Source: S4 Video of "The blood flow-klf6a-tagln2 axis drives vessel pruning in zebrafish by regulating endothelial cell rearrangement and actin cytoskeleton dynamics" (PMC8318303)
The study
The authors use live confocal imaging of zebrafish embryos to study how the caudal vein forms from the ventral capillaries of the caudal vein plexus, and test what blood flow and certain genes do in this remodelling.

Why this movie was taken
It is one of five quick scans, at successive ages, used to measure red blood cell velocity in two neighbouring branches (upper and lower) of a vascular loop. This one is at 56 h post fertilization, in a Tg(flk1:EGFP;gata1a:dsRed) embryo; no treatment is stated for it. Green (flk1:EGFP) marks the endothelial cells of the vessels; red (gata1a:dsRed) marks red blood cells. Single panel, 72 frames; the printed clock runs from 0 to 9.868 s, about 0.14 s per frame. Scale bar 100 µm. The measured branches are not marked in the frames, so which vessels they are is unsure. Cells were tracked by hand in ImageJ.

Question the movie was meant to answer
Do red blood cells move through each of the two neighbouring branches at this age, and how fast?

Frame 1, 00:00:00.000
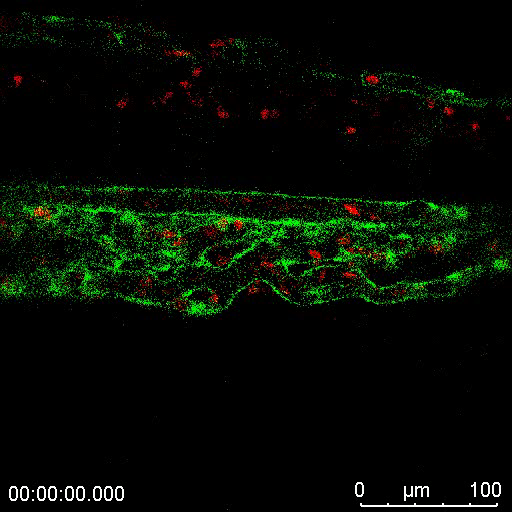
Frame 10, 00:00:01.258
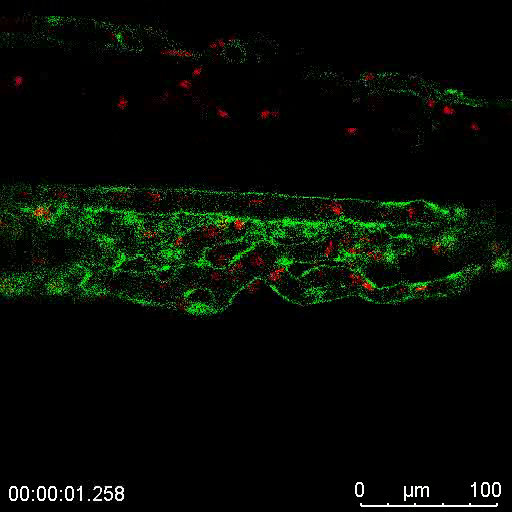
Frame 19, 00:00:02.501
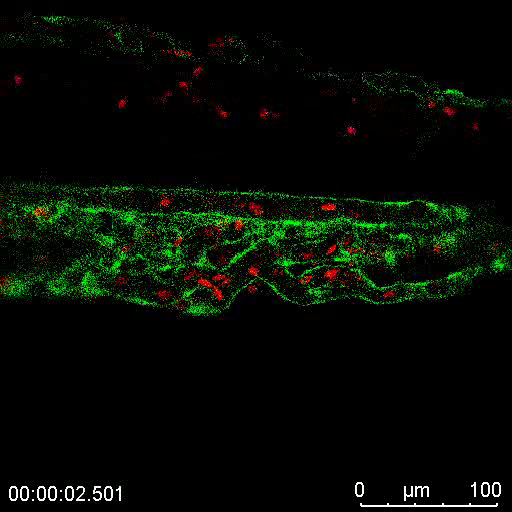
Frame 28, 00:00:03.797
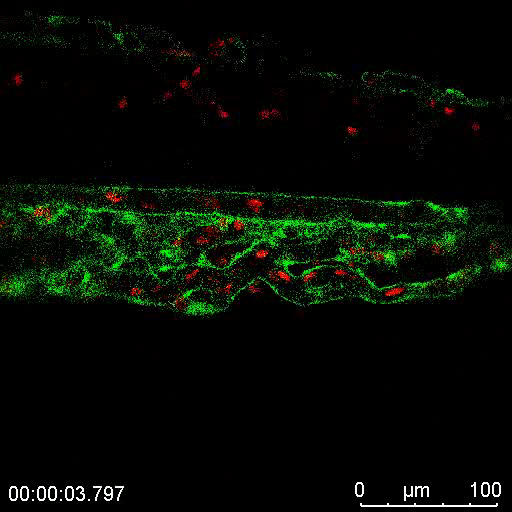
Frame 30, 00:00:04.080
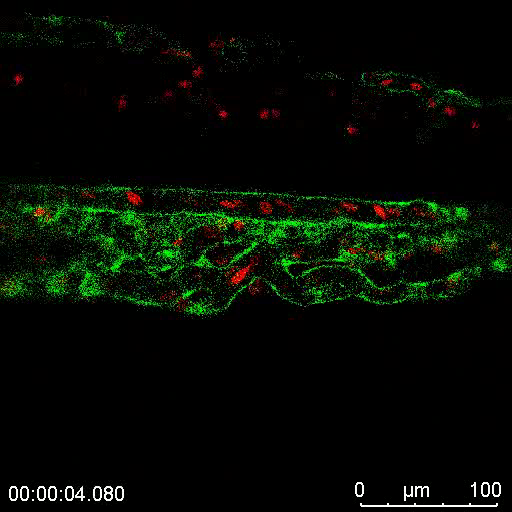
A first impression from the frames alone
One limb of a small venous loop is avoided by red cells while its partner is heavily used. Seen in frames: over about 10 s, gata1a:dsRed cells pass over the island in repeated, sometimes dense batches (for example 7.366, 7.783 and 8.756 s), but none is recognised in the limb beneath it. The limb stays empty even when cells crowd at the split, so low overall traffic does not explain it. Established knowledge: low-flow loop segments are the ones pruned in zebrafish brain. Inference: this is a branch that has lost red-cell flow before, or while, it closes. A lumen too narrow for cells but still carrying plasma, or a limb partly out of focus, is also possible.

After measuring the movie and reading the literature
Red cells skip a closing vein branch
In one small vein loop of a zebrafish tail, red blood cells pass only through the upper branch while the lower branch, already crossed by vessel-wall tissue, gets none in 72 frames; the source paper itself reports this and shows the branch being removed.

The tail vein of a zebrafish embryo forms from a mesh of small vessels, and surplus branches are removed. The first reader noticed that in one loop red cells use the upper limb and skip the lower one, and suggested that the lower limb had lost red-cell flow before or while closing. Both points hold, and both are the source paper's stated result. What cannot be tested here is plasma flow, because there is no tracer, and closure in depth, because each scan is one plane.

The observation is real. The walls of both limbs are sharp. A cell is found in the lower limb in 0 of 72 frames, and in none of 20 shifted mask positions. The identical mask moved into the upper limb finds cells in 38 of 72 frames, and the split beside the limb in 29. Blob counts agree: none against 56 detections. The only contrary sign is faint contact at the limb's left mouth in 3 frames.

The other four movies act as controls, since by shape they show the same loop. Cells appear in the lower limb in 29 of 72 frames at 48 hpf and 11 at 51 hpf, then in none at 53.5, 56 or 58.5 hpf. The 51 hpf control is weak: stricter blob rules give 5 or 0 detections, and mask shifts give 2 to 13 frames. At 53.5 hpf shifts give 0 to 2. The 48 hpf control is firm at every shift, 15 to 36 frames.

One detail corrects the reader. The limb is not simply narrow: green tissue crosses it at 56 hpf, and more fills it at 58.5 hpf. That favours closure over an open, plasma-only channel, but this is inference.

The paper settles the rest. Fig 2C shows a matching loop with an arrowhead for lack of flow in this limb at 56 hpf and the limb gone at 73.5 hpf; Fig 2E, citing this movie, plots zero velocity there at 56 hpf. Red-cell depletion before narrowing and regression was also already described in this vessel bed, and reduced flow before pruning in brain and eye.

A loose end is that the limb is nearly cell-free at 53.5 hpf while looking open, whereas the authors say narrowing comes first. They tracked two cells there, and ten seconds in one plane is only a hint. The finding is correct and ordinary.

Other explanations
1. Open lumen carrying plasma but no cells (plasma skimming): about 10% as the main cause at 56 hpf, about 25% as a contributor at 53.5 hpf. For: in S3 the limb looks open in plane yet is almost cell-free; PMC8220266 argues for skimming. Against: green bridge at 56 hpf. Untested, no tracer.
2. Limb out of focus: about 4%. Against: its walls are sharp in the same plane as the upper limb, cells are seen in it at 48-51 hpf, and Fig 2C, from time-lapse imaging described in Methods as stacks, agrees.
3. Chance or low traffic: <1%. 0 of 72 against 38 of 72 with the same mask.
4. Mask position, threshold or display: <1%. 0 in all 20 shifts and at lower threshold; red reaches 248 nearby.

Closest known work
Nearest: PMC8318303 (opened; source paper), same movie, same result; nothing is left as new.
PMC8220266 (opened): caudal vein plexus, 48-54 hpf, intermittent and complete red-cell depletion, then stenosis and regression; same phenomenon in another embryo; proposes plasma skimming.
PMC3419171 (opened): midbrain segments lose flow before pruning; other bed.
PMC3795766 (opened): eye vessel, reduced red-cell flow precedes regression; other bed.
PMC10706262 (opened): pillars, meshes and closing lumens in the same plexus; does not address this split of cells in the passages read.

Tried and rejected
Focus error, low traffic, threshold, blob rule and mask position do not explain the empty limb. Red contacts at the limb's left mouth in 3 frames do not reach cell size in that box and are not seen inside the limb. The stationary spot just outside the ventral wall in S5 is not a cell in the limb. The order-of-events reading from S3 is too thin and has a published precedent.

